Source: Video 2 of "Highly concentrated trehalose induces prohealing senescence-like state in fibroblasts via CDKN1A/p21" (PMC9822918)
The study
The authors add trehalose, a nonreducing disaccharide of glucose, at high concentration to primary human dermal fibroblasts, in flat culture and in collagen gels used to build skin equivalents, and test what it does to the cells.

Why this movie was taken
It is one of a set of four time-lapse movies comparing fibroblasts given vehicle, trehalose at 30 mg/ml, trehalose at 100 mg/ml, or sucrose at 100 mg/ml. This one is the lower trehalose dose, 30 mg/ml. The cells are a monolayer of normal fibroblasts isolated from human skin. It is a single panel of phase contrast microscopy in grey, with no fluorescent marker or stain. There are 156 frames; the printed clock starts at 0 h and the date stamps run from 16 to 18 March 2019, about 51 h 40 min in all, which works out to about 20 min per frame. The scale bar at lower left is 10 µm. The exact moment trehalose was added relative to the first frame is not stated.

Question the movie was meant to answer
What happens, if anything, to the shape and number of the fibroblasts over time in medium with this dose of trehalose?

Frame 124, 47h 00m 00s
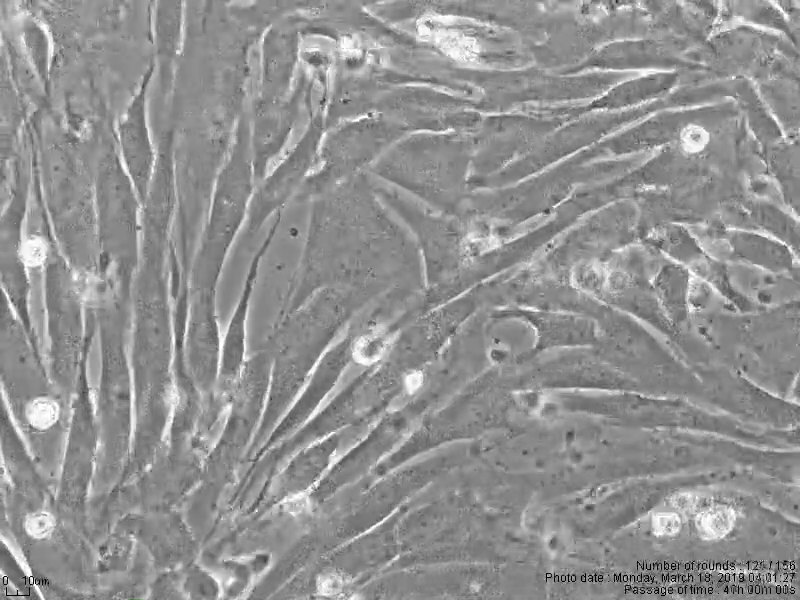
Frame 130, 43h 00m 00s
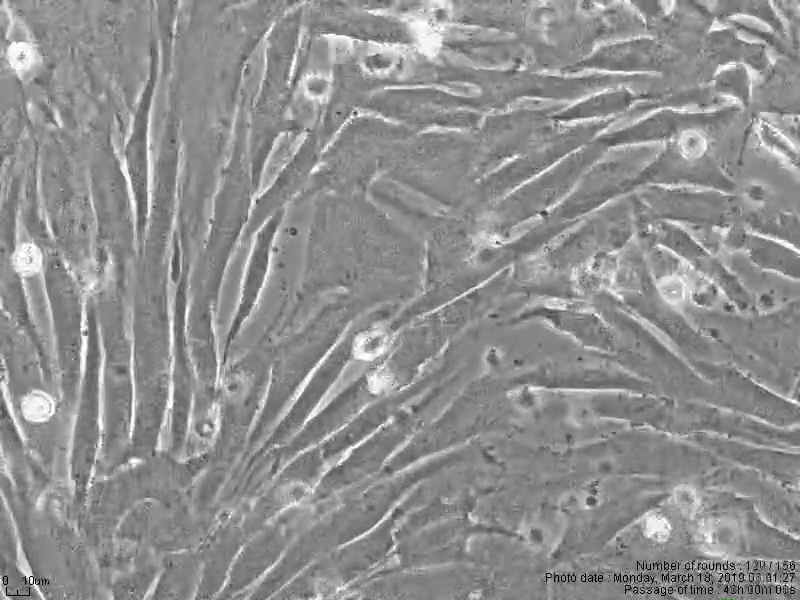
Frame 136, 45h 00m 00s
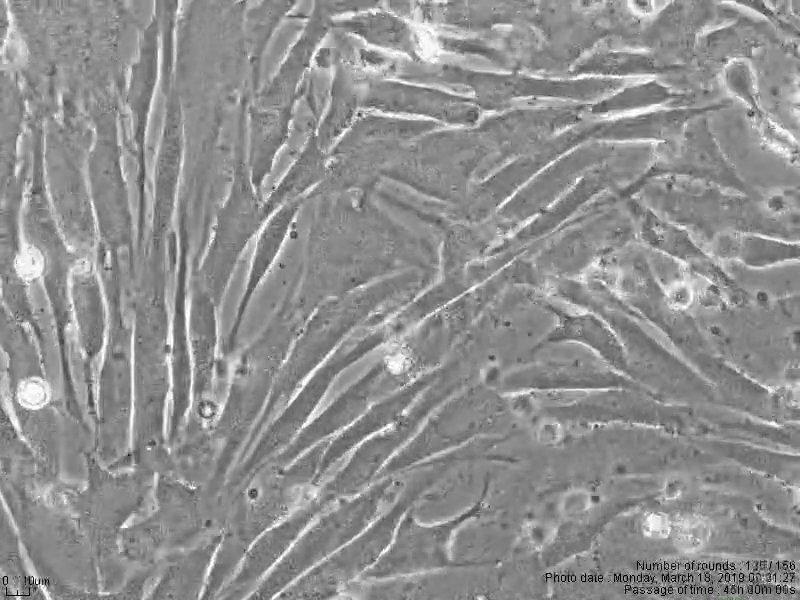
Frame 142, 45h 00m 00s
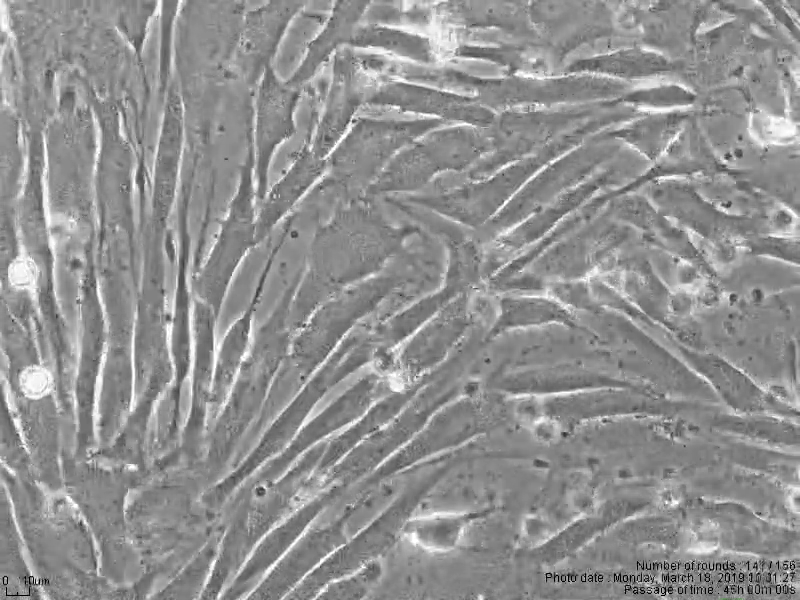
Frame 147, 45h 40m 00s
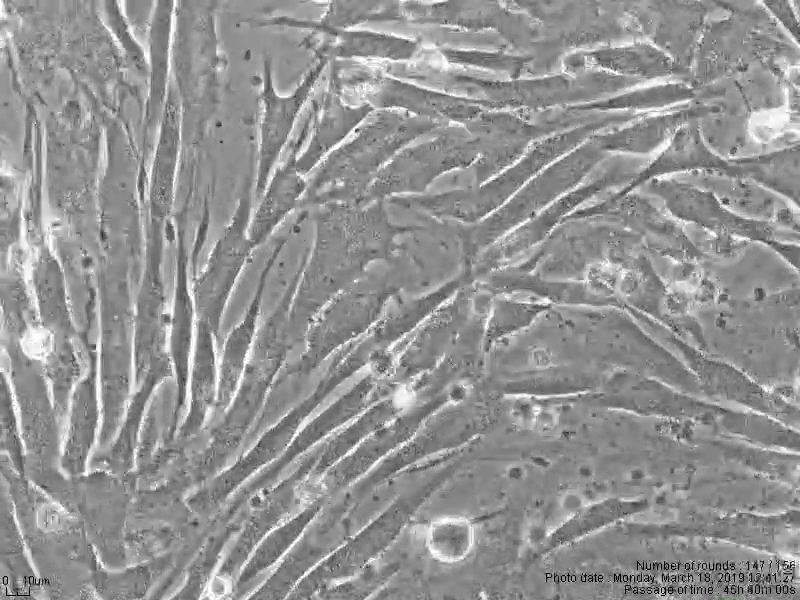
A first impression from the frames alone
Spindle tips stop in register at a domain boundary, and three neighbours there later round up almost together. Seen: from about frame 124 the left bundle's spindles end along one ragged front above a flat or transverse area. The front persists for hours. Around frames 148-151 three cells at this front lose their spread shape within about an hour and do not divide or respread by frame 156. Elsewhere rounding is mostly one cell at a time. Known: in aligned cell layers, stress and cell extrusion can concentrate at defects in orientation. Inference: tension at the mismatch between two bundles, or one failing cell unloading its neighbours, may trigger coupled detachment. A dose-weakened adhesion could set the threshold. This is one cluster in one field, so coincidence is possible.

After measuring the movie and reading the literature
Three fibroblasts round up near an alignment mismatch
Three skin cells near a spot where two aligned groups of cells meet rounded up almost together, but only two of the three were at that spot and other small groups rounded up elsewhere in this movie and in the untreated control, so a special role for the spot is not shown.

The mechanism was not tested: nothing in this movie measures tension, adhesion or death, and one cluster cannot show that losses are coupled. What can be checked is where and when cells round up.

At the lower left of the 30 mg/ml trehalose movie, upright spindle-shaped fibroblasts end along a ragged line above a flat patch. This is real. It is older than reported: alignment in the patch had fallen from 0.67 at frame 20 to 0.24 by frame 92, and the tips are lined up by about frames 98-102.

Three of three named cells round at frames 148-151 without dividing. Only two of three are at the front, 35 px apart; the third is 131-161 px away in strongly aligned tissue, and its fate at 155-156 is unclear. The two front cells stay round for six frames, unlike the quick divisions elsewhere, so dying or detaching is the likely reading, by shape alone.

Grouped rounding is not special to the front. About four cells fragment or round at frames 81-86 elsewhere, and about four in vehicle at frames 135-138, more than 500 px from any detected defect, while vehicle's own front shows no trio. In 30 hand-picked onsets, clusters of three or more arise in 20% of time shuffles, and the eight late onsets placed at random give one in 18%. Over 29 events, distance to defects (131 against 154 px, p=0.105) and alignment (p=0.61) do not differ from random.

Several results go against me. The two front cells are among the least aligned positions in the field, and three of four cells in each comparison cluster are below their own field's median alignment. The hand-picked list shows weak clustering (p=0.022 at 160 px), which falls to 0.092 without the trio and is absent in automatic tracks. A single injected trio is recovered only 25% of the time. An effect of poor alignment on cell loss is therefore not excluded.

The paper shows 24 h shape (Fig. 5) and, at 30 mg/ml, absorbance equal to vehicle (Supplementary Fig. 8); it does not discuss this. Defect-associated death is already reported in glioma cultures and in simulations. Only coupled release would be new, and it is not shown. I read this as ordinary late cell loss, two members of which lay at a poorly aligned spot. A blinded event list in many fields with a death marker would decide.

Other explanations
(1) Cells are lost more readily at poorly aligned places or defects, whether or not losses are coupled: about 17%. For: 2 of 3 trio cells and 3 of 4 cells in each comparison cluster are at low relative coherence; dying cells used the same spot earlier. Against: cell C is in strongly aligned tissue, pooled tests over 29 events are not significant, the front stood about 16 h, and defect number depends on smoothing (40, 6 and 0 defects at 12, 18, 26 px before the trio). Needs: blinded event list, death marker, many fields.
(2) Contagious local loss or shared local damage, independent of alignment: about 12%. For: clusters of about 4 at 81-86 and in vehicle; weak curated p. Against: not robust to removing either cluster and absent in automatic tracks.
(3) Stalled mitosis: about 5%. For: Fig. 5 reports G2/M accumulation, but at 100 mg/ml. Against: 8 of 8 checked mitosis strips, 6 here and 2 vehicle, end in rapid division or flattening, mostly within 1-3 frames, while A and B stay bright and round for 6 frames with no plate seen.
(4) Compression or focus artefact: about 1%; A and B persist across the keyframe. It remains possible for C's change at 155.
(5) Trehalose-weakened adhesion: untested; grouped loss also occurs in vehicle, and absorbance at 30 mg/ml equals vehicle at 24 h.

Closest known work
Nearest opened: PMC12247727 (passages), glioma cultures with a caspase-3 reporter: about 30% more apoptosis signal at -1/2 defects and about 33% less at +1/2 heads. Same: death related to orientation defects in aligned elongated cells. Differs: pooled statistics, other cell type, no coupled group.
PMC10112887 (passages): simulations tying extrusion to half-integer defects by stress concentration, tested against Poisson-placed events. Model only.
PMC10372565 (passages): fibroblasts at imposed +1/-1 defects, density explained by division rate, little cell-cell adhesion; no rounding timing.
PMC5439518 (Saw 2017): could not be opened; known only through citations in checks.
PMC10108703 (search opening only): extrusion cascades in Drosophila EGFR mutants.
Left as new: only the idea that fibroblasts at a mismatch release as a coupled group, and this movie does not establish it.

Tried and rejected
First bright-blob tracker gave 145 tracks in the main movie, many debris or re-detections, so montages were used to hand-pick 30 onsets; that list is subjective and not blind, and no equally curated list was made for vehicle. Knox tests on both lists, cluster removal and injected positive controls. Defect maps are unstable in flat patches. My first reading that the vehicle cluster lies in 'well-aligned' tissue was narrowed: absolute coherence is 0.64-0.89, but relative to its own field three of four are below the median. 'Not real' refers to the claimed coupling at the boundary as a distinct effect; the front and the three roundings are real. The scale bar was not read reliably, so distances stay in pixels.

